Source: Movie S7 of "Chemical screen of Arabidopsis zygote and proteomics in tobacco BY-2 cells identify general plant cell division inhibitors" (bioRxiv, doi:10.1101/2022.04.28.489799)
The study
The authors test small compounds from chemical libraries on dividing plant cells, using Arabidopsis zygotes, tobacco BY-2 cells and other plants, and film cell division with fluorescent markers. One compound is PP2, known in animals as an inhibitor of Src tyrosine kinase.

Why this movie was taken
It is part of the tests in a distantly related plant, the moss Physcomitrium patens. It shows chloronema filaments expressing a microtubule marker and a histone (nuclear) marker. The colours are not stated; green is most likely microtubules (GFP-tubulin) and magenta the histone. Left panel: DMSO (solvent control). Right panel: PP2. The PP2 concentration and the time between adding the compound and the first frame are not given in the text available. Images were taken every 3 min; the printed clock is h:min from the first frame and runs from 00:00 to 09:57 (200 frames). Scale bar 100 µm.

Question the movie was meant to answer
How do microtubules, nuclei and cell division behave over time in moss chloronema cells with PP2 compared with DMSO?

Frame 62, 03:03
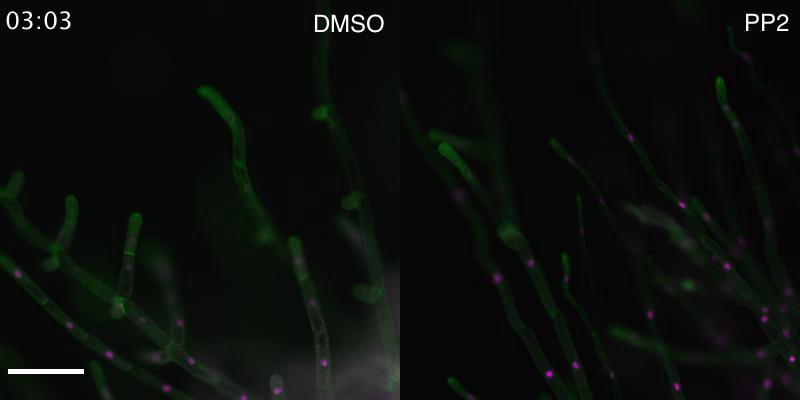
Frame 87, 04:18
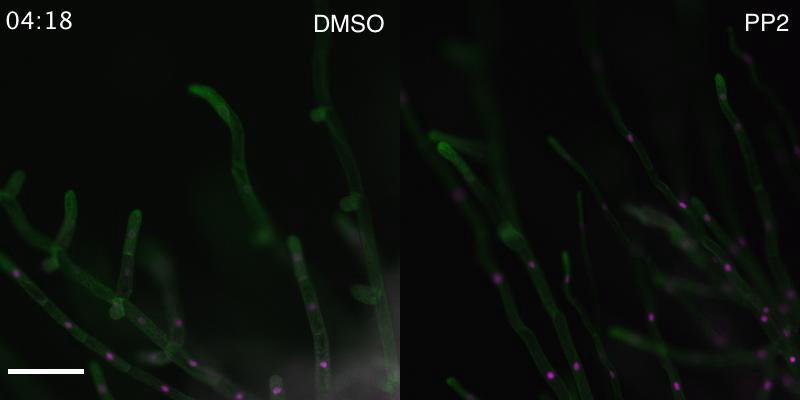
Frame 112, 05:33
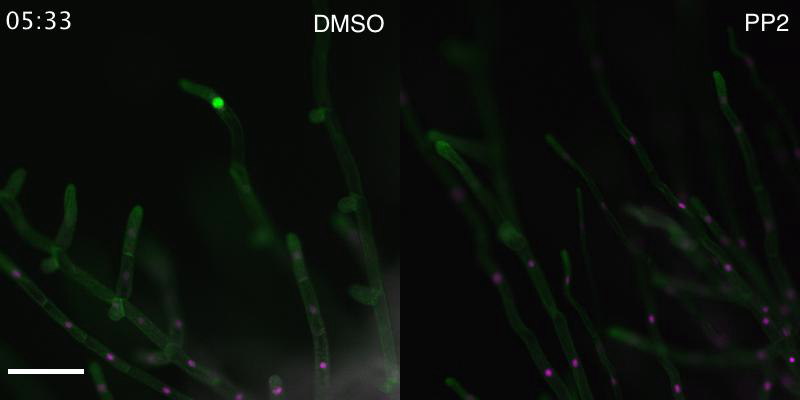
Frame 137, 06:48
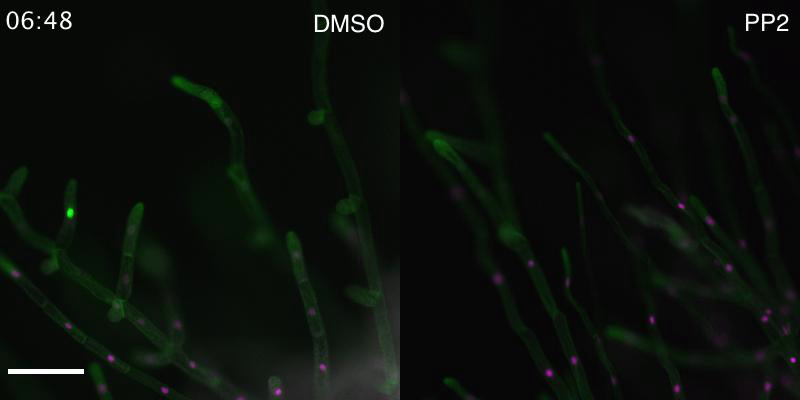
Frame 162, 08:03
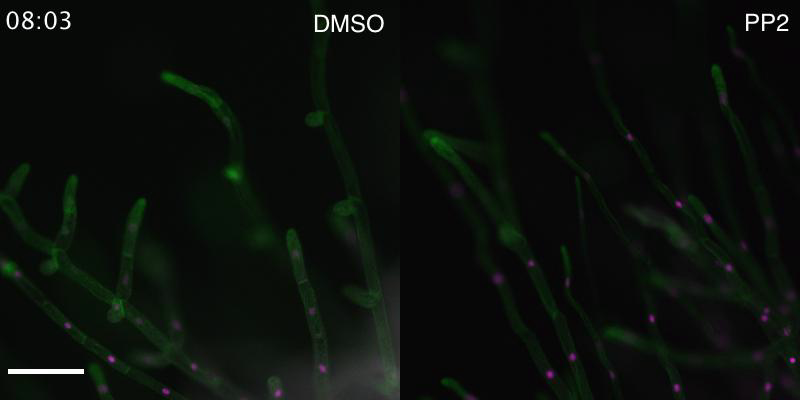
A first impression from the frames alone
Sister nuclei separate widely after failed cytokinesis, then reunite hours later and may fuse in a vegetative cell. Seen: histone signal separates at 02:03, the nuclei reach about 45 µm apart, then return and form one histone-labelled body by 08:03. A neighbouring binucleate cell does the same by about 06:15, with summed histone signal close to the two nuclei together. A third probably does so by about 08:30. Established: moss cells that fail cytokinesis can become multinucleate and polyploid. Inference: return and merging of interphase nuclei may be a direct route to a single polyploid nucleus, distinct from mixing of chromosomes at the next mitosis. Close packing or overlap without membrane fusion is the main alternative.

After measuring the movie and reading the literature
Moss sister nuclei reunite after failed cell division
In one moss cell that failed to build a new wall under PP2, the two daughter nuclei moved about 45 µm apart and came back together hours later, which the source paper already reports and calls nuclear fusion, although the movie cannot show that the nuclei really fused.

Whether these nuclei fuse cannot be settled here: that needs an envelope marker, a nucleoplasm exchange test or DNA content, and the film has none of these.

What can be seen is their movement. In moss, a dividing tip cell normally lays a wall between its daughter nuclei, which then move apart. The one DMSO pair tracked does this, going from about 37 to 82 µm apart with a wall band between. The PP2 cell flagged by the first reader does not. It separates its chromosomes at about frames 41-43, forms a short-lived knot of microtubules and no lasting wall band, and its nuclei are 44-45 µm apart by frame 80. The basal nucleus then travels to the apical one, which hardly moves. The gap is 16 µm at frame 152, and no dip remains from frame 159 to the end. The joined body then advances as one.

This whole sequence is clear in 1 of 4 mitotic PP2 cells noticed. One other is plausible and two could not be scored. A neighbouring cell, whose division was not filmed, shows the return at frames 121-127, but a nucleus of another filament lies close to its lower nucleus.

Several measurements fail to support fusion. The images are wide-field, 10x. Total histone is roughly kept, as expected either way, and a static nucleus drifted by 40%, so sums are not DNA content. The joined body is elongated, but so was the single nucleus before division. The paper's own Movie S1 speaks against reading one body as one nucleus: in the PP2 zygote, sister nuclei look like one round body at frames 23-31, then resolve into two separate nuclei by 54-57, before what looks like one mitotic plate at 59. Joining at the next mitosis also fits earlier moss work, where some multinucleated cells divided with a single spindle. BY-2 nuclei under PP2 end pressed together, but were never widely apart. I put true fusion at about 0.35, a judgement.

The finding is not new. The main text states that PP2 in moss gives binuclear cells 'and subsequent nuclear fusion', citing this movie, and Fig. S7C shows what appears to be the same cell, separated at 03:00 and joined at 08:51. Its legend says only 'two accompanied nuclei'. The published version repeats the claim. What is left is distances and timing in one cell, the one-sided approach, and one zygote where apparent union reverses. The cause of the movement is untested.

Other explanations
1. Close packing or overlap without membrane fusion: about 0.6. For: in the one S1 PP2 zygote the nuclei make one round body (aspect 1.1-1.3, frames 23-31), then two lobes at 33-35 and two separate nuclei at 54-57 before what looks like a single plate at 59; the Fig. S7C legend says 'two accompanied nuclei'. Against: no lobes reappear in moss cells A and B before the film ends.
2. Overlap in projection of nuclei of different cells: under 0.05 for A (both come from one observed division), about 0.2 for B, where filaments cross and the division was not filmed.
3. Focus drift or bleaching: unlikely in A, where positions follow smooth paths and the sum is roughly conserved; a focus change is possible for B's lower nucleus.
4. Failed chromosome separation: rejected for A; the nuclei were 45 µm apart.

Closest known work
Nearest: PMC9971157, the published version of the source (passages opened): same claim of binuclear cells then nuclear fusion in moss. Left as new: only the distances and timing in one cell, and the one-sided approach.
PMC6433463 (passages opened): moss kinetochore RNAi gives cytokinesis failure, cells with two or more nuclei and polyploid plants; 10% or 25% of multinucleated apical cells later divide with a single spindle. Same outcome of failed cytokinesis; differs in cause, and the passages read describe joining at the next mitosis, not in interphase.
PMC4712874 (passages opened): Arabidopsis cytokinesis mutants with multiple, polyploid nuclei; no live return of nuclei in the passages read.
PMC10609895 (abstract only): nuclear membrane fusion in plant reproduction.
PMC7987345 (abstract only): SABRE moss mutants with cytokinesis failures.

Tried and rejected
Shape as a fusion test: uninformative, since the pre-mitotic nucleus is equally elongated. The dip test gave two shallow peaks (0.96) in that single nucleus, so only deep dips count. Summed histone: roughly conserved, but expected with or without fusion; it is also above the pre-mitotic sum, and in S1 the summed signal rose about threefold over the film, so it is not a measure of DNA. Static nucleus c2 fell from 4271 to 2569 over frames 20-200, so sums in the panel drift; c1 started off target at frame 20. Divider at x=465,y=170: histone not visible. DMSO divider 2: too faint to track. Searches for moss nuclear transport and BY-2 nuclear reunion gave no closer paper.

